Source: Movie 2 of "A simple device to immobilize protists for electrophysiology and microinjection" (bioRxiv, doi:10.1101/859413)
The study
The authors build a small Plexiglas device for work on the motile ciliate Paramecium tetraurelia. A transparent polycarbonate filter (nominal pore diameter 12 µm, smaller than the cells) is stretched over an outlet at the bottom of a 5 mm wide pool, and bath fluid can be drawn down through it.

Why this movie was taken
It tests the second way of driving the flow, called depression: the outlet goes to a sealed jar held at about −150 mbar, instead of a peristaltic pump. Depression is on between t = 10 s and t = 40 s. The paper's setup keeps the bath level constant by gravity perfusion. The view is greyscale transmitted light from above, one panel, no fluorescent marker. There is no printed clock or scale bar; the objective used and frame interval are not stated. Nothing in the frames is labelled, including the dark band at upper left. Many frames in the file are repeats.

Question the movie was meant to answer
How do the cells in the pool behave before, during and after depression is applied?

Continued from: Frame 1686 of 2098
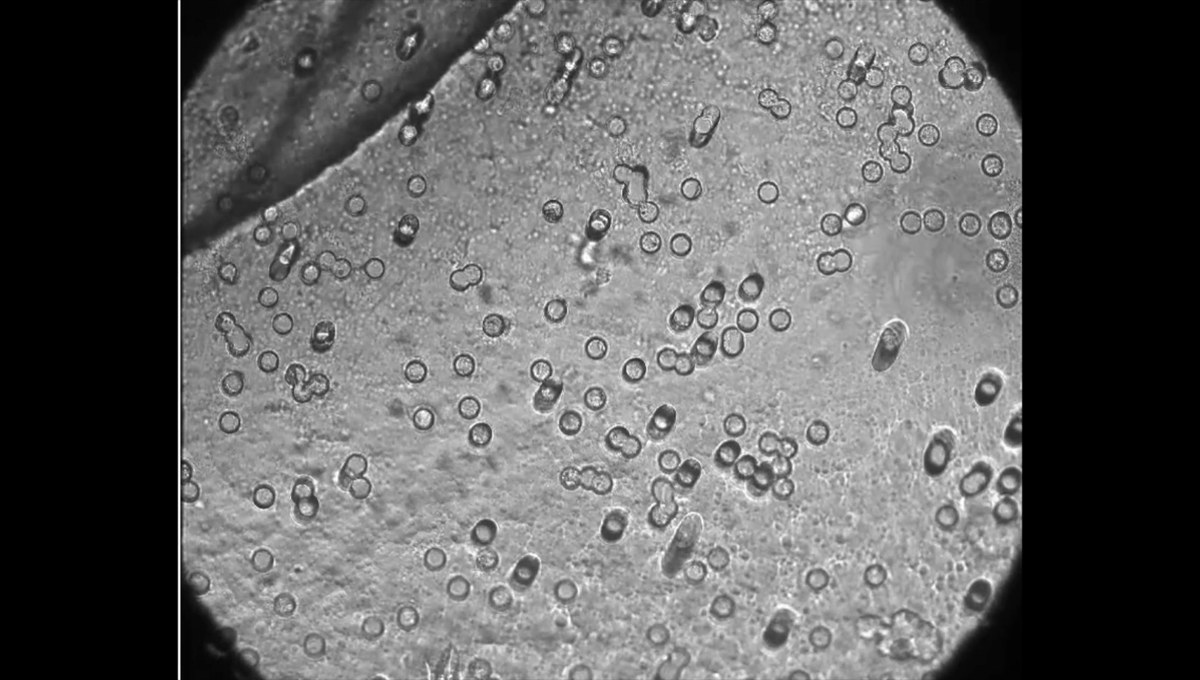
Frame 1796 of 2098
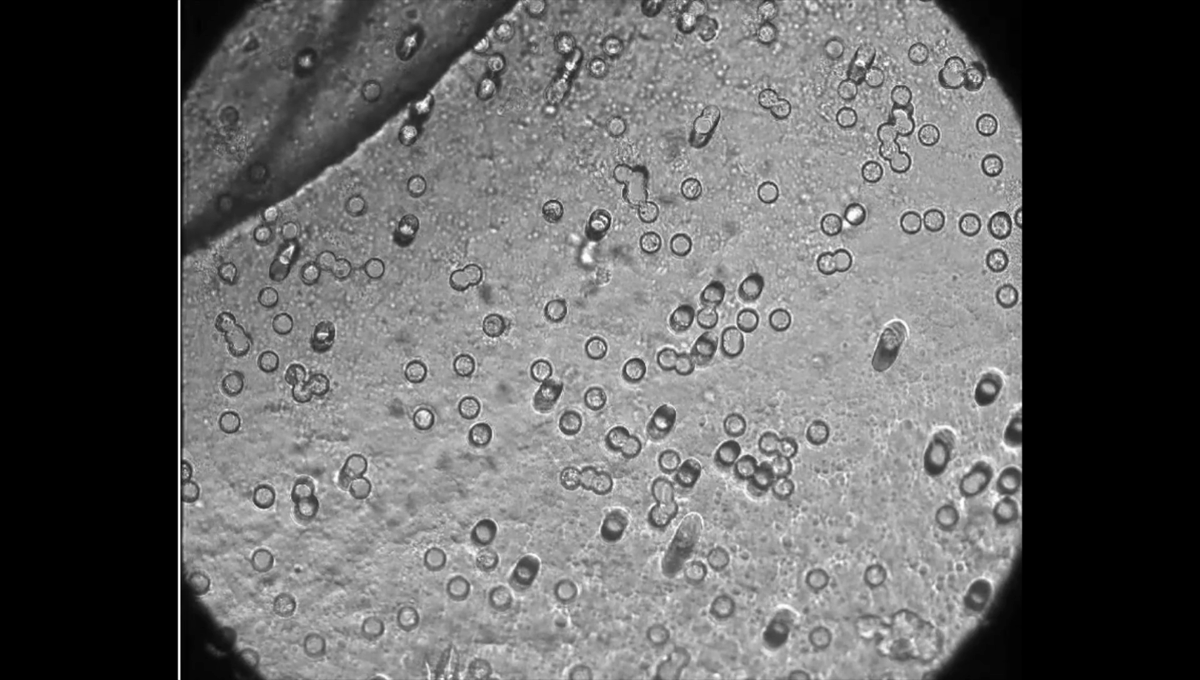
The last Paramecium above the filter has gone, and the membrane then stays empty. Its fading shadow turns along the edge toward the far side of the field and slips out within about seven frames, leaving the pores it veiled sharp and open. The turn and exit are visible; the continued fading also fits the suspected climb, but part of the body is already out of view.

For about 100 frames no cell lies on the pores or passes above them. Even a fast swimmer would need about half a second to cross this field, so one near the filter would have been noticed. With so few cells in view at any time, such a gap is unremarkable and resembles the empty stretches before suction. It says nothing about the health of the former captive.

The useful contrast is with depression, when one Paramecium stayed over the same pores for several hundred frames. Now nothing is settling or being held, as expected if flow through the filter is too weak to overcome swimming. The dark particle that reached a pore during suction still lies there, so the motile cells left and this inert matter did not.

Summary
A Paramecium normally goes where its cilia drive it. Fluid drawn through the filter opposes that thrust, and pores narrower than the body let fluid pass while holding the cell. Times assume 30 frames per second; the two later captions lie about 910 frames apart, close to the stated 30 s of depression, which supports this rate.

Before suction, several blurred swimmers crossed above the pores and none was held (frames 61–89, 145–165, 237–285). After the presumed onset, one cell looped slowly down from the near edge, sinking into focus (frames 477–561, 16–19 s), and was caught by its trailing end. It pivoted about that end, flattened and stayed for some 700 frames, probably pressed down by flow into the pores it covered. A second cell, mostly beyond the far corner, swung about every 2 s. A third touched the membrane and withdrew (frames 949–981). The first captive's hold slackened from about frame 1189 (about 40 s). Around the "Depression off" caption it slipped loose and left by frame 1301, and the corner body vanished at almost the same time (frames 1281–1285). Afterwards cells swam, curved and glided over open pores (frames 1317–1690), then the field was empty.

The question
The movie answers it for the few cells in view. Before depression, cells pass freely. During it, one cell is clearly immobilised (frames 561–1261) and a second is probably caught but still turning, while others pass above or touch the membrane and leave. Afterwards both disappear within about ten frames of each other, the first looking intact, and other cells swim normally. Capture is therefore reversible for the cell followed, with motility probably preserved. Onset is marked only by an unfilled caption (frame 337), where the companion pump movie says "Pump on". Capture came some 7 s later, so it probably waits for a cell to stray near the pores. So few cells in a small field cannot give capture efficiency, and identity and health after leaving view are unknown.

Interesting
1. The captive landed with its trailing end first, pivoted about it, and left with the opposite end leading, so it may be held by its rear while its front keeps pulling. The order of events is clear, the cause is not. Track many landings at several pressures with cilia imaged at high speed, comparing normal and deciliated cells.

2. The corner cell swung with a period of 55–60 frames, which fell to under 30 just before release. Cilia may keep turning a pinned cell, faster as the hold weakens. The rhythm is clear, but most of the body was out of view, so the cause is uncertain. Film whole captives while pressure is lowered in steps, and test whether deciliation stops the turning.

3. After suction, a cell pushed its end over the pores, withdrew, re-entered on a new heading and glided at roughly 60–100 µm/s, far slower than the swimmers above (frames 1389–1541). Surface contact may trigger avoiding reactions and stall the touching cilia, or residual flow may drag on the cell. Compare gliding on porous and solid floors, with and without prior suction, while tracking beads to measure flow.

